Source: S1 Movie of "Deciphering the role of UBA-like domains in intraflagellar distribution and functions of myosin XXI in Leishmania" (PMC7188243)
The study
The authors express GFP fusions of myosin XXI (Myo21), full length or lacking one or both of its UBA-like domains, in cultured Leishmania donovani promastigotes (the elongated, flagellated form found in the sand fly), and compare the cells, including how they swim.

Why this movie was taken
It belongs to the motility measurements. The file has no descriptive caption; from the order of movies cited in the text it shows cells expressing full-length Myo21-GFP, the control for the deletion constructs. It is one greyscale field of many live cells; it looks like transmitted light, so the GFP is not what is seen. There is no staining. The microscope was a Nikon Eclipse Ni-E with a 40X objective. The methods describe 30 s time-lapse movies for tracking individual cells and 100 frames per second videos for swimming analysis; which of these this file is, and its playback speed, are unsure. Many frames in the file are repeats. No clock or scale bar is visible in the frames supplied.

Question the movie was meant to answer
How do cells expressing full-length Myo21-GFP move, along what paths and how fast?

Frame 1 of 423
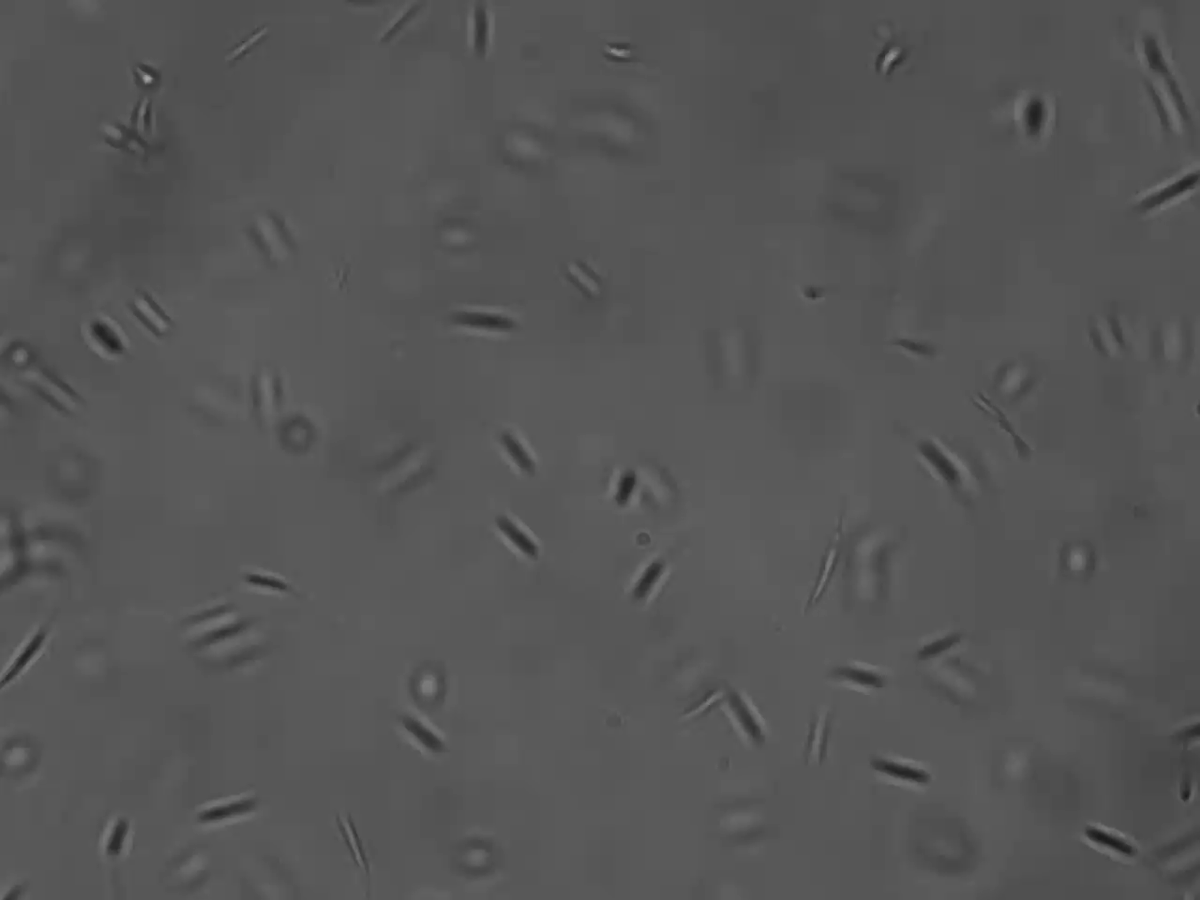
These are Leishmania promastigotes: spindle-shaped cells stiffened by microtubules under the membrane, each normally with a single flagellum at its anterior end. In Leishmania generally, dyneins bend the flagellum's 9+2 axoneme, with the paraflagellar rod alongside it. Waves running from tip to base pull the cell forward, flagellum first, while an asymmetric beat from base to tip turns it. Myo21, an actin-based motor, does not drive the beat itself; earlier work found that its loss impairs flagellar assembly, including the paraflagellar rod, and motility. Cells with full-length Myo21-GFP therefore give the reference swimming against which loss of the UBA-like domains can be judged.

The culture now holds dozens of mostly separate, elongated cells pointing in all directions, with no shared heading. They occupy several depths, some sharp and others blurred, so they are free to swim in three dimensions and may leave focus without stopping. Oval or round profiles could be rounded cells or promastigotes seen end-on. A few cells lie together in a small cluster, perhaps attached or dividing. Thin extensions on some cells are probably flagella, but most flagella are too faint to resolve. A single frame cannot show who is swimming, and GFP level and location are not visible here.

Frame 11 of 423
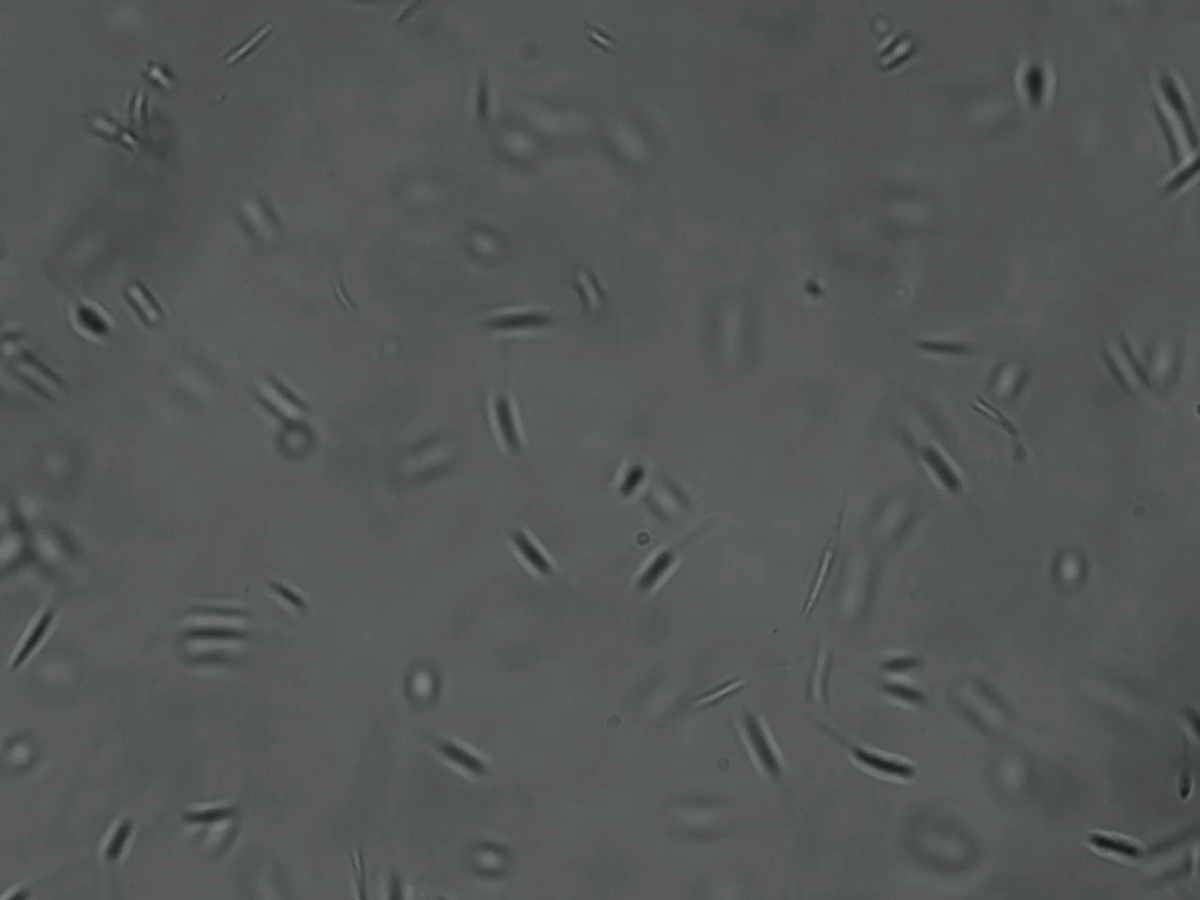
Many promastigotes are swimming under their own power, each on its own heading. Neighbours advance in different directions while others hold position, which rules out flow of the medium. Several cells shifted by up to roughly half a body length or more, mostly along their long axis, as expected when flagellar thrust acts on a stiff, slender body. Two cells near the centre advanced toward the end bearing a thin extension, probably the flagellum, which fits pulling by tip-to-base waves.

Another central cell swung toward vertical while moving, perhaps after a brief asymmetric beat, though a helical path could look similar. Right of centre, a long slender cell stayed in place with its flagellum extended, possibly because it is attached, while a separate short rod swam about a body length toward its rear end. The fine curved line just below that rod is the flagellum of a dark cell, which advanced behind it. The cluster's cells shifted little overall. Changes in sharpness suggest some cells moved in depth. Without reliable timing, these displacements cannot give speeds.

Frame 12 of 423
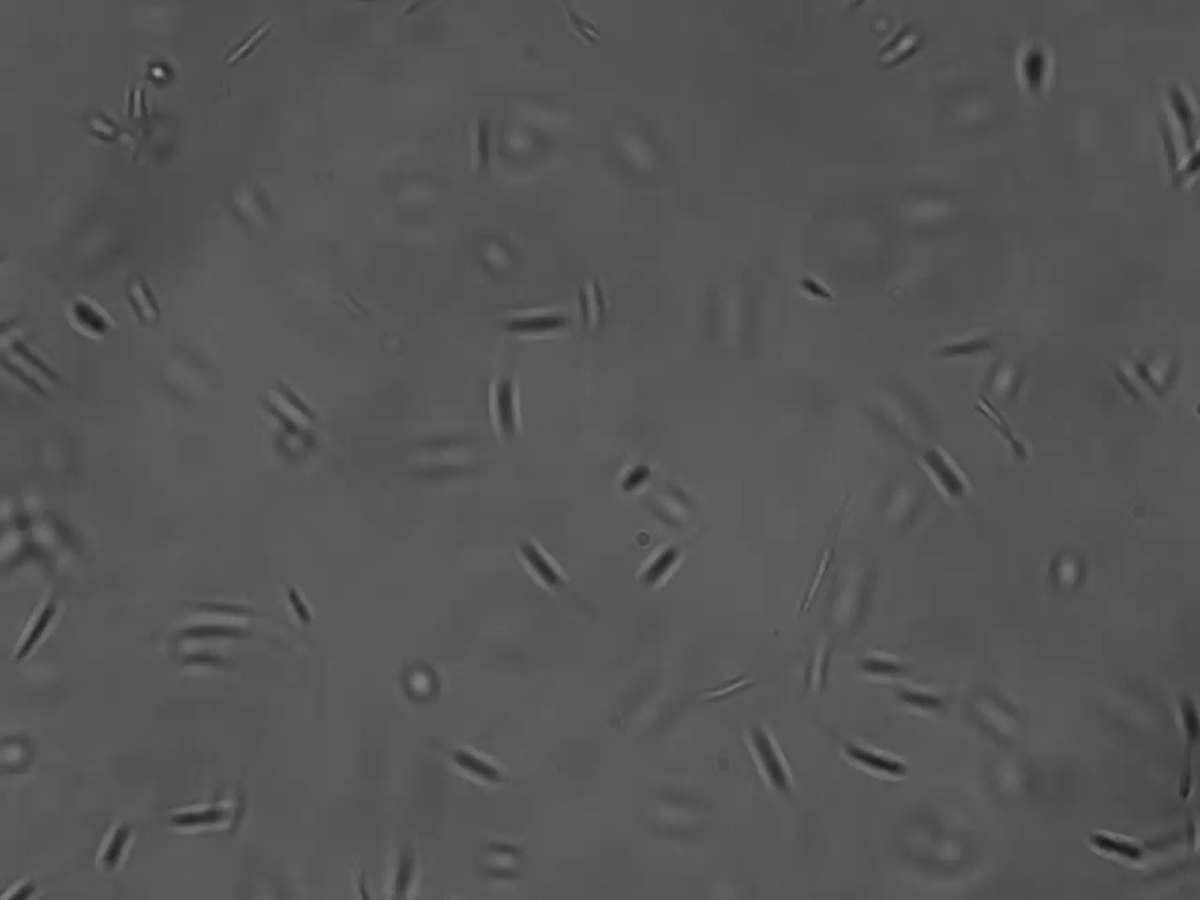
Individual promastigotes keep swimming, flagellum leading in the clearest cases. The cell left of centre advanced toward its faint lower extension, and the one at lower right moved toward its thin upper-left extension, again fitting pulling by tip-to-base waves. Two neighbouring cells at lower right slid in opposite directions, so each supplies its own thrust. The long slender cell right of centre kept its place, while the short rod behind it drew slightly closer.

Other cells are reorienting. The short cell left of centre turned steeply as it moved, and one near-round profile in the upper right lengthened into a small rod, so it was probably a tilted promastigote rather than a rounded cell. Rotation during helical swimming, or brief asymmetric beating, could explain such turns.

The fastest cells moved roughly a third of a body length. In typical Leishmania, that would be implausibly fast for 10 ms, so successive distinct images are probably further apart.

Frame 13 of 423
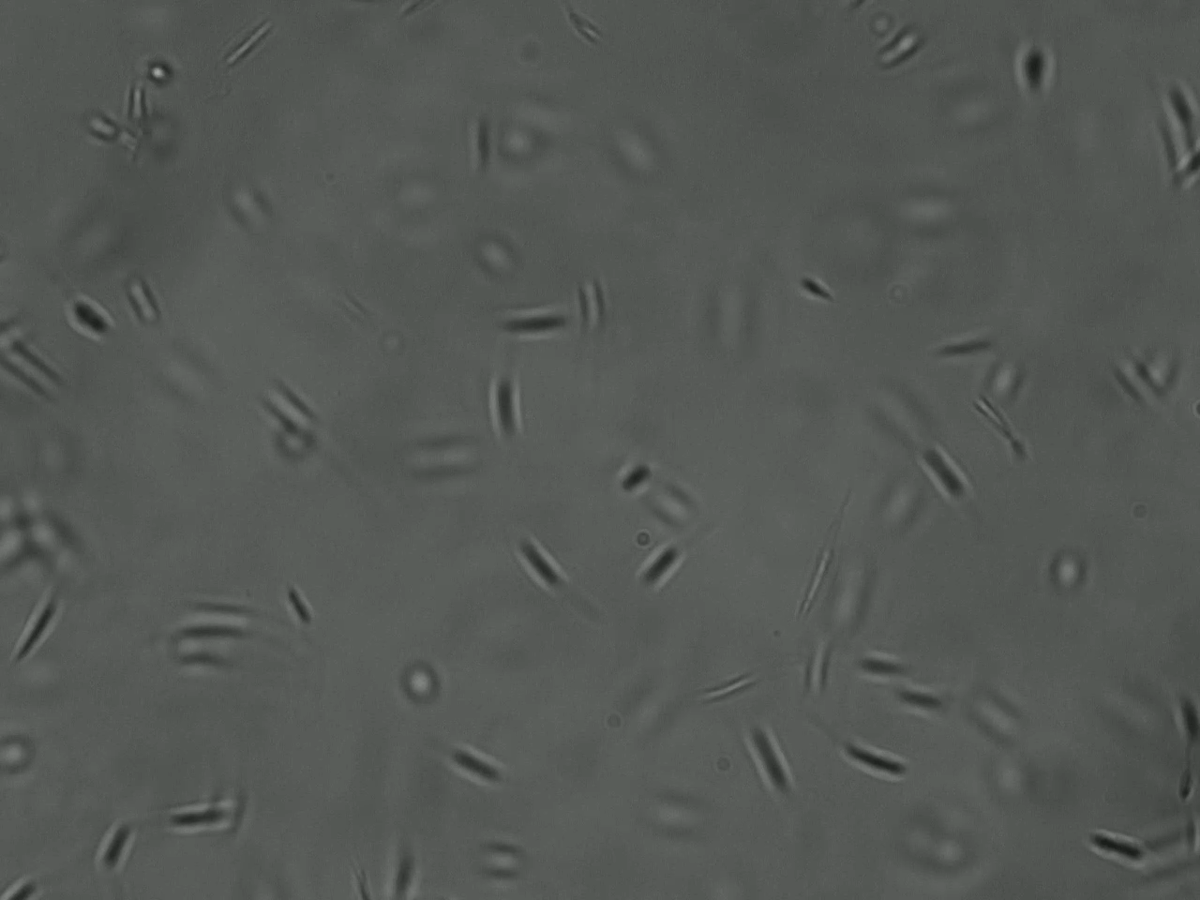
No promastigote visibly swam, turned or changed depth over this interval. Cells that had just been advancing kept the same position, tilt and focus, as did their stationary neighbours. Dozens of independently beating cells would hardly all pause together, so this is almost certainly a repeat of the same captured moment and should not count as a stop or lower any measured speed.

Several flagella are easier to trace because fine detail is better preserved here, not because they grew or moved. A cell just below centre has a thin extension from its upper-right end, and the long, slender cell right of centre tapers into one at its upper end. These mark each cell's probable anterior end, and so the direction in which a tip-to-base beat would pull it. The still image cannot show whether those flagella are beating.

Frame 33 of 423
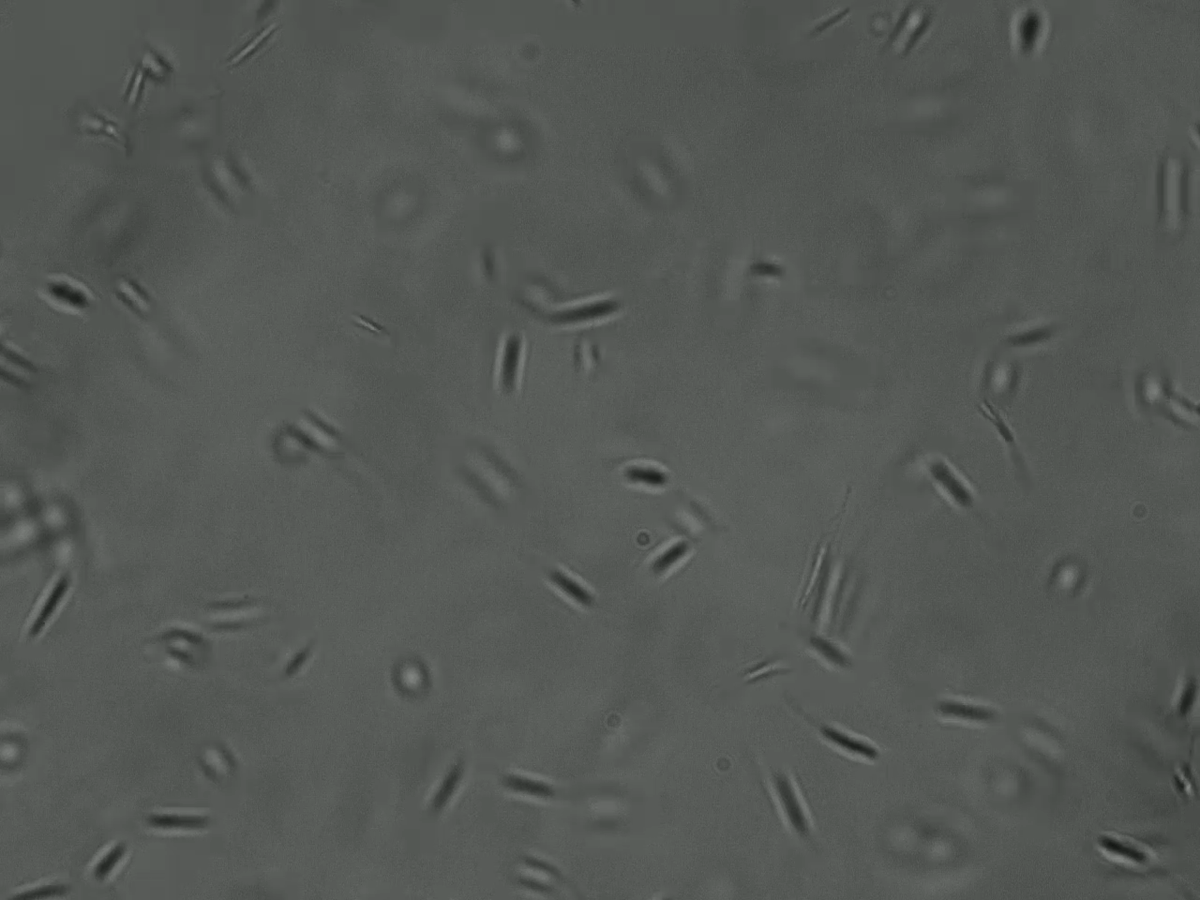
Promastigotes are swimming again from where they stood, which supports reading the previous stillness as a repeated image. Thrust and turning continue cell by cell. The cell at lower right again advanced toward its long anterior extension, fitting tip-to-base pulling. The two neighbours that had been sliding in opposite directions are now about two body lengths apart. The cell left of centre kept moving along its earlier heading, toward the end that bore its extension. A faint line behind it points to a blurred cell following on nearly the same course, so it may be that follower's leading flagellum and does not count against flagellum-first swimming.

Other cells mostly reorient. One central cell turned nearly in place, and a short cell lower left swung through a large angle while advancing roughly a body length; brief base-to-tip beating or helical rolling could do either. The slender cell right of centre still holds its place, so it is probably attached. Two round profiles right and left of it barely moved or changed shape, making rounded, non-swimming cells more likely there.

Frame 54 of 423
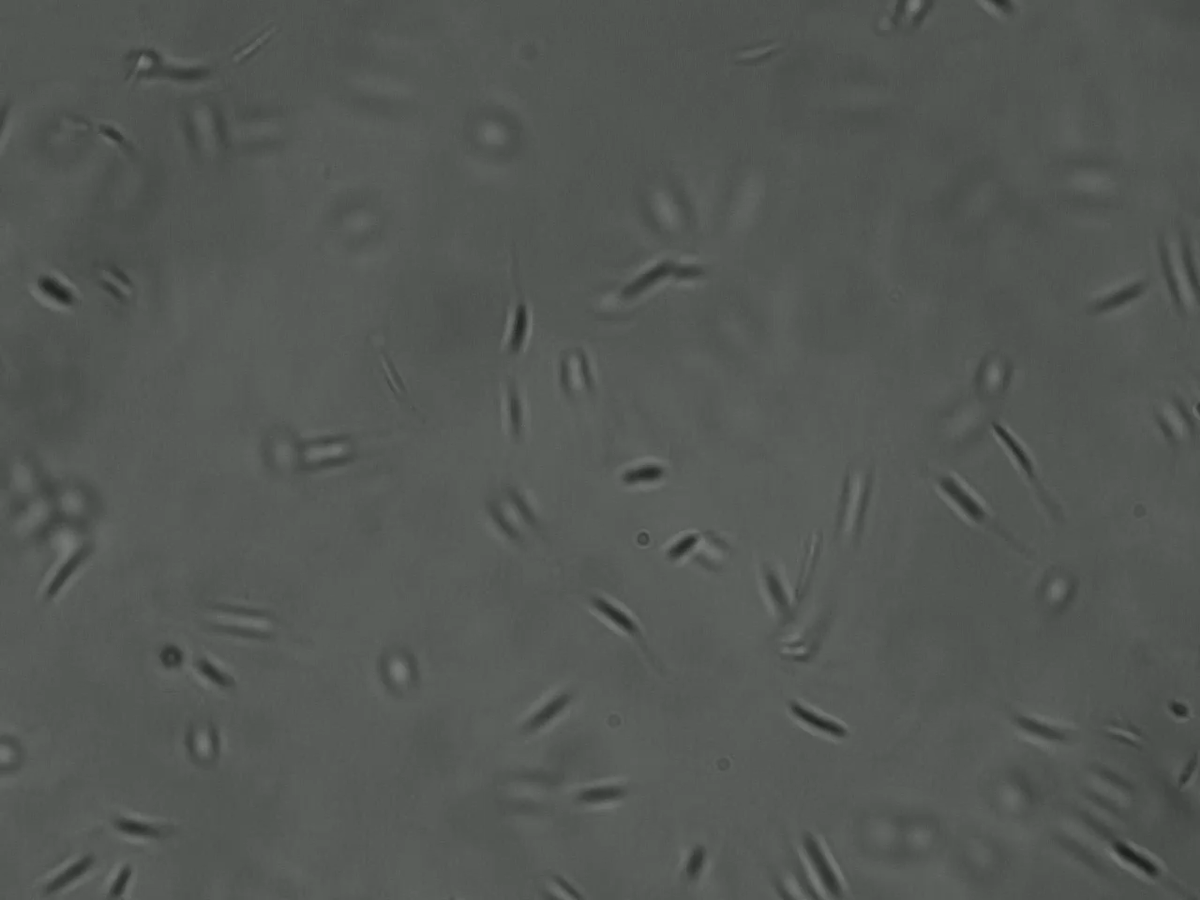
The promastigotes keep making net headway, and several of the clearest swimmers now show the flagellum at the leading end. The cell just below centre advanced toward the flagellum now visible at its lower-right end. Two cells left of centre passed closely in opposite directions, and the upward one carries its long flagellum in front. Both fit pulling by tip-to-base waves.

Near the centre top, two other promastigotes approached each other and now look like one bent body; this is an encounter or overlap, not division. Right of centre, the short rod that had been approaching the slender cell has swum up past it and away, and a dark cell has crossed behind it. The slender cell stayed, so its stillness is its own and attachment remains possible.

Left of centre, a cell swung around the end beside a round profile and travelled little, with its flagellum at the free end. It may be tethered there, so that its beat turns rather than propels it, or it may simply be turning beside another cell. The round profiles and left-hand cluster barely moved, still suggesting non-swimmers.

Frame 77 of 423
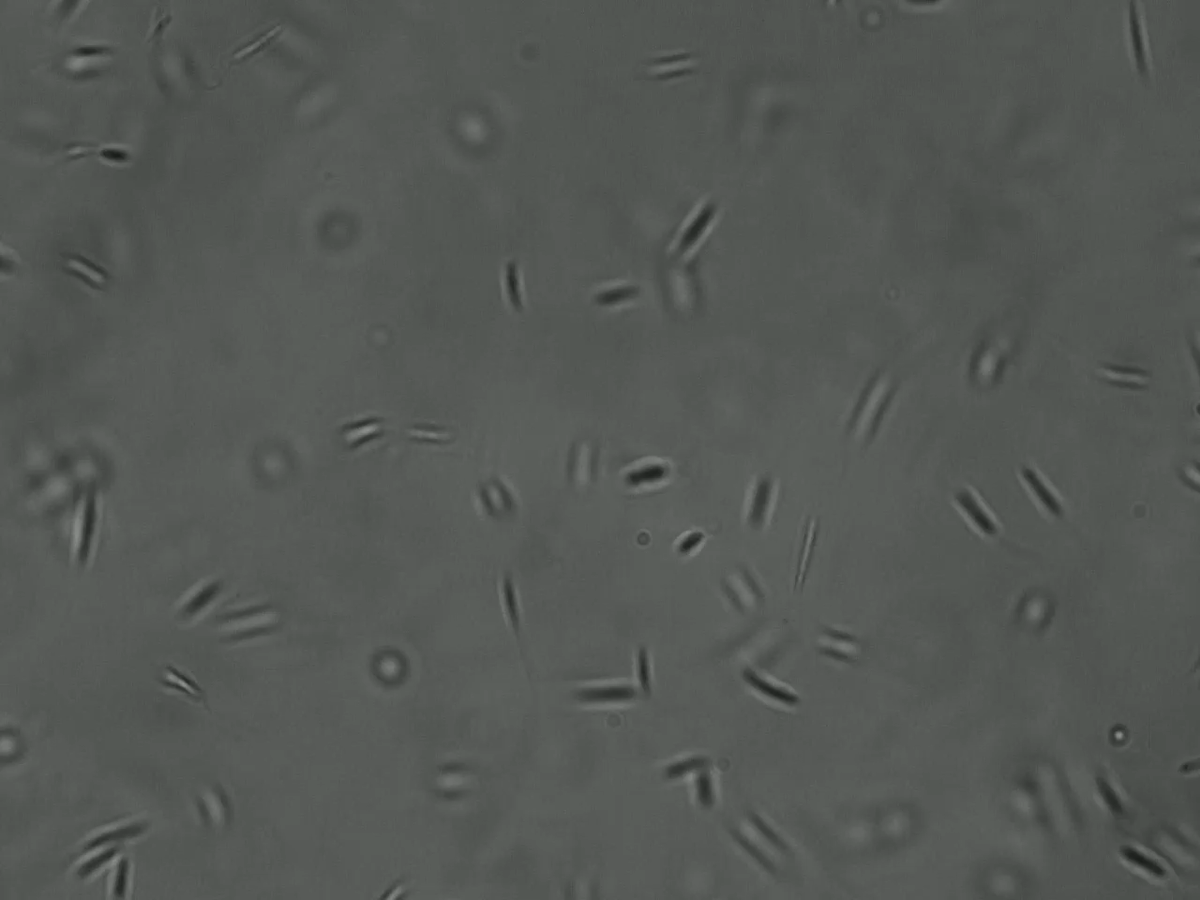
The promastigotes keep swimming along individual, often curved paths, at clearly different speeds. The cell just below centre advanced about a body length in the direction of its flagellum while turning steadily from oblique to nearly vertical. That fits tip-to-base pulling along an arc, perhaps part of a helix, rather than one abrupt reorientation. At right, two neighbours began with parallel flagella: the upper moved about a body length flagellum-first, the lower less than half that, so thrust or drag differs even between similarly oriented cells.

The two cells that looked like one bent body have separated, confirming an encounter. Below centre, two initially separate swimmers have converged into a V, so this shape alone does not indicate division.

The possible tether left of centre did not hold: that cell moved clear by over half a body length, toward its flagellum, while a second, fainter swimmer arrived ahead of it. The round profile it left behind stayed round and almost in place. Other round profiles also moved little, and one slender cell right of centre still holds its place.

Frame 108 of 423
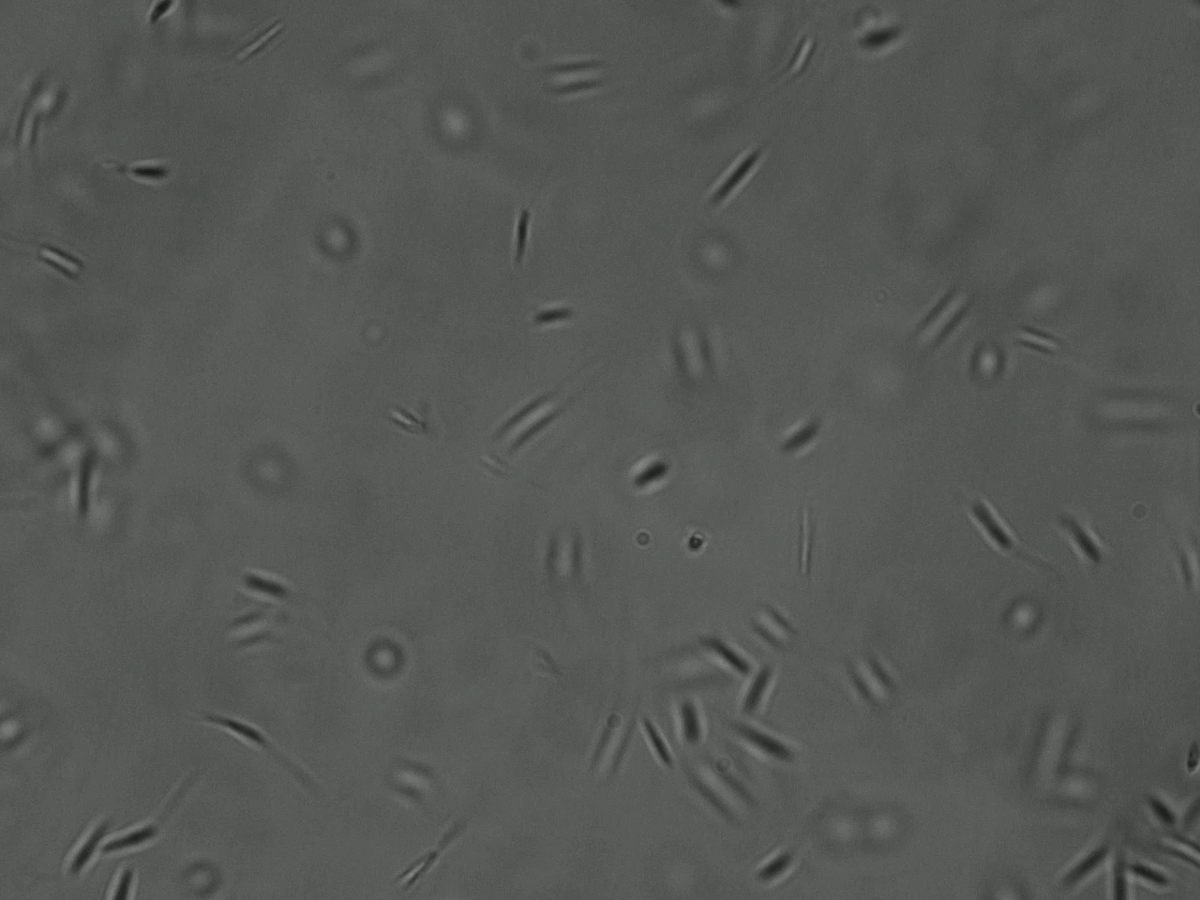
The promastigotes swim past one another without obvious loss of heading, so crowding here looks like crossing traffic rather than adhesion. Below centre, two cells cross at right angles and each continues along its own axis, probably at slightly different depths. The two cells of the V also separate, which confirms an encounter rather than division.

Flagellum-first swimming persists: two cells above centre advance toward thin upper extensions, and one at lower left travels about a body length toward its long flagellum. At right, the upper of the paired cells again outruns its neighbour, so their speed difference is sustained, whether from beat, tilt or drag.

The swimmer I followed along an arc is one of the pair that crossed: it stays sharp and keeps swimming in the direction it had turned. Left of that crossing, another cell shortens and fades, probably as it tilts and leaves focus, so apparent slowing can be movement in depth. Near the centre, a short rod turns almost end-on while staying put, showing how a promastigote can look round. Some other round profiles still barely move.

